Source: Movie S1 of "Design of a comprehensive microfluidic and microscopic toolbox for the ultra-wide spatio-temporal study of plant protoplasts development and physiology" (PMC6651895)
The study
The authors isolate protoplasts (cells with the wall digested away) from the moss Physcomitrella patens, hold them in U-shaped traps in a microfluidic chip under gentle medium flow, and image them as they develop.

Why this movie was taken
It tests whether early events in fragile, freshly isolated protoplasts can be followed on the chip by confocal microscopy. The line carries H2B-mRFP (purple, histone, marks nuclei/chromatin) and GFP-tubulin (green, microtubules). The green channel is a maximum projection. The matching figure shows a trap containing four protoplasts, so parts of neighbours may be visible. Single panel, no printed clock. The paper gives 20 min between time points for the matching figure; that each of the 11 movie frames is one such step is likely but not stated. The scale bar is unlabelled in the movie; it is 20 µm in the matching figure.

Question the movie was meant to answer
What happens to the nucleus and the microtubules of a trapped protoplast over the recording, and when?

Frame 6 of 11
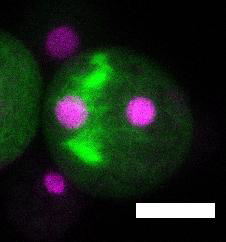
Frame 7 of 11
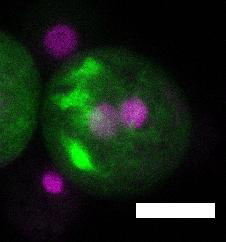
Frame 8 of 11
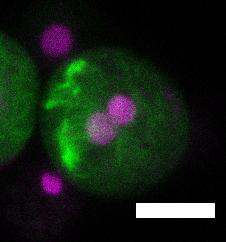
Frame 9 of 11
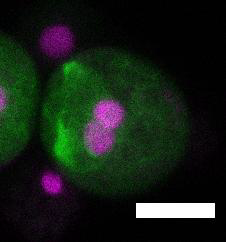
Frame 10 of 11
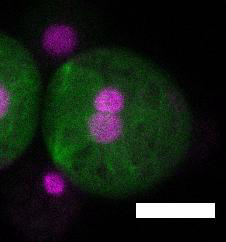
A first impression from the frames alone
Daughter nuclei part, then return to the cell centre as a pair while their axis turns steadily. Seen: the projected separation is 17-18 µm in frames 5-6, drops to about 7.5 µm in frame 7, then stays near 6-7 µm. Nearly all of that drop comes from the neighbour-side nucleus moving 8-9 µm inward. In frame 7 the pair's midpoint lies within about 2 µm of where the single nucleus sat in frame 2. From frame 6 to frame 10 the pair axis turns in one sense by roughly 80 degrees, then turns back about 10 degrees, while trap-mate nuclei hardly move. Known: plant daughter nuclei can be drawn back toward the new plate, and moss nuclei are moved by cytoskeletal motors. Inference: an active re-centring and pairing step, with the nuclei either on two faces of a plate or in one undivided cytoplasm. An axis of constant length swinging into depth would also shorten in projection and could explain part of the drop; both nuclei dim in frame 7, which fits a depth change.

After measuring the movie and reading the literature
Sister nuclei return to the new wall
In one dividing moss protoplast, the two daughter nuclei came back together, mostly by one moving about 8 µm, at the place where a new calcofluor-stained band (probably the new wall) was appearing, and the line joining them then turned by about 80 degrees while the cell itself stayed still.

Limits first: this is one cell, the images are flat projections, and nothing tests cause. True 3D distance cannot be measured here.

A trapped moss protoplast goes through its first division. The first reader saw the daughter nuclei part, come back together and turn as a pair. The measurements agree in 1 of 1 division. Separation in the image is 17.4 µm in frames 5-6, 7.5 µm in frame 7, then about 6 µm. The neighbour-side nucleus moves 8.5 µm and its sister about 2 µm. The line joining them turns from 0 to 82 degrees by frame 10, then back 11. The pair's midpoint is near the cell centre only in frames 7-8 and then drifts off by about 3 µm, so "re-centring" is too strong.

What do they return to? The paper's second movie shows the same cell stained with calcofluor, a wall dye. Stage jitter ties the two movies together: the division movie is calcofluor frames 19-29. I rechecked this with separate markers; the best one, the lower trap-mate nucleus, matches with r = 1.00 in x and 0.92 in y, and the rival lag fails in y. This supports 20 minutes per frame.

Two results follow. The cell does not turn in plane: its surface marks rotate by at most one degree. And a new calcofluor band appears near the earlier phragmoplast. It starts to rise around frame 5, a frame or two before the nuclei approach, and climbs through frame 11; a pre-division control lacks it. I infer that it is the new plate. The left nucleus lies 11-14 µm from it in frame 6 and 2-5 µm in frame 7; by frame 9 both nuclei lie within about 3.5 µm. Phragmoplast microtubules meanwhile move to the neighbour-side edge.

One result goes against a simple picture. The right nucleus starts on the other side of the band but ends on the left side of its midline, with its sister. An oblique plate could give this, and so could a cell with two nuclei and no complete plate. So return to the band is seen; nuclei on two faces is not. Tilt may account for some of the shortening. Motors are untested.

Fig. 4b shows frames 1-8 without describing the movement; Additional file 1 could not be opened. The nearest opened paper, PMC6433463, follows two nuclei after failed cytokinesis in moss filaments, not this movement. Return of nuclei to the plate is ordinary plant biology; the measured turn is a modest detail.

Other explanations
1) Constant-length pair tilting into depth (about 13% as the main cause). Needs about 16 µm depth difference. For: unequal dimming, overlapping discs. Against: 8.5 against 2 µm lopsided motion and a 3 µm midpoint shift. Not excluded; partial tilt is likely. 2) Failed cytokinesis with both nuclei in one cytoplasm (about 15%). For: in frames 9-11 both nuclei lie on the same side of the band midline; microtubule patches end at one side of both nuclei; protoplasts observed long by confocal did not grow on. Against: the new band and a curved-edged region in frames 9-11. The return movement would still be real. 3) Whole-cell rotation in plane (under 2%): calcofluor marks on this cell turn by at most 1 degree in S2 frames 19-29 and band slope stays -8 to -10 degrees in frames 6-11, while the pair turns about 80. 4) Drift, splice or swapped nuclei (under 2%): trap-mates stable; fitted radii differ consistently (about 4.1 against 3.5 µm).

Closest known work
Nearest opened: PMC6433463, same GFP-tubulin/H2B-mRFP kind of moss line in protonema; failed cytokinesis leaves two large nuclei in one cell. Same: labels, species, fate of daughter nuclei. Differs: filament cells and kinetochore knock-downs; no nuclear return measured in the passages read. PMC9072379 (opened): moss metaphase spindle drifts over 5 µm in a TPX2 mutant; before anaphase, not nuclear return. PMC4171706 (opened): myosin VIII guides moss phragmoplast expansion; not daughter nuclei. PMC10360171 (opened): maize division; no passage on return to the plate found. PMC8298521 (opened): says KCH kinesins redundantly mediate moss nuclear positioning; not this stage. PMC3472504 (opened): kinesin catalogue. Recalled but NOT read: moss kinesin-14 (KCBP, KCH) papers on nuclear transport; two guessed ids were not in the collection. Return of daughter nuclei toward the plate is established plant knowledge (recalled). Left as new: size and timing of the approach and the 80 degree turn in a round protoplast, set against a wall stain in the same cell (n = 1).

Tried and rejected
Whole-cell rotation: rejected. Stage drift: rejected. Focus slip alone: radii do not shrink. Pre-existing calcofluor marks as the band: control ratio shows none, although thin surface marks elsewhere predate division. First wide band mask replaced by normalised profiles. Results against my reading: band/flank is not flat throughout, it was 0.82-0.87 in S2 frames 1-5 before settling; averaged trap-mate y jitter gave r = -0.16 at lag 18 and the dim upper trap-mate y gave -0.02, while silhouette y gave 0.64 with lag 26 slightly higher at 0.68, and silhouette x amplitude is compressed so its residual favours no useful lag; right nucleus crosses the band midline. Cell 1, with no division seen here, has weaker contrast in the same ratio (p95/median 1.29 against 1.71, S2 frame 29), a control of one cell.

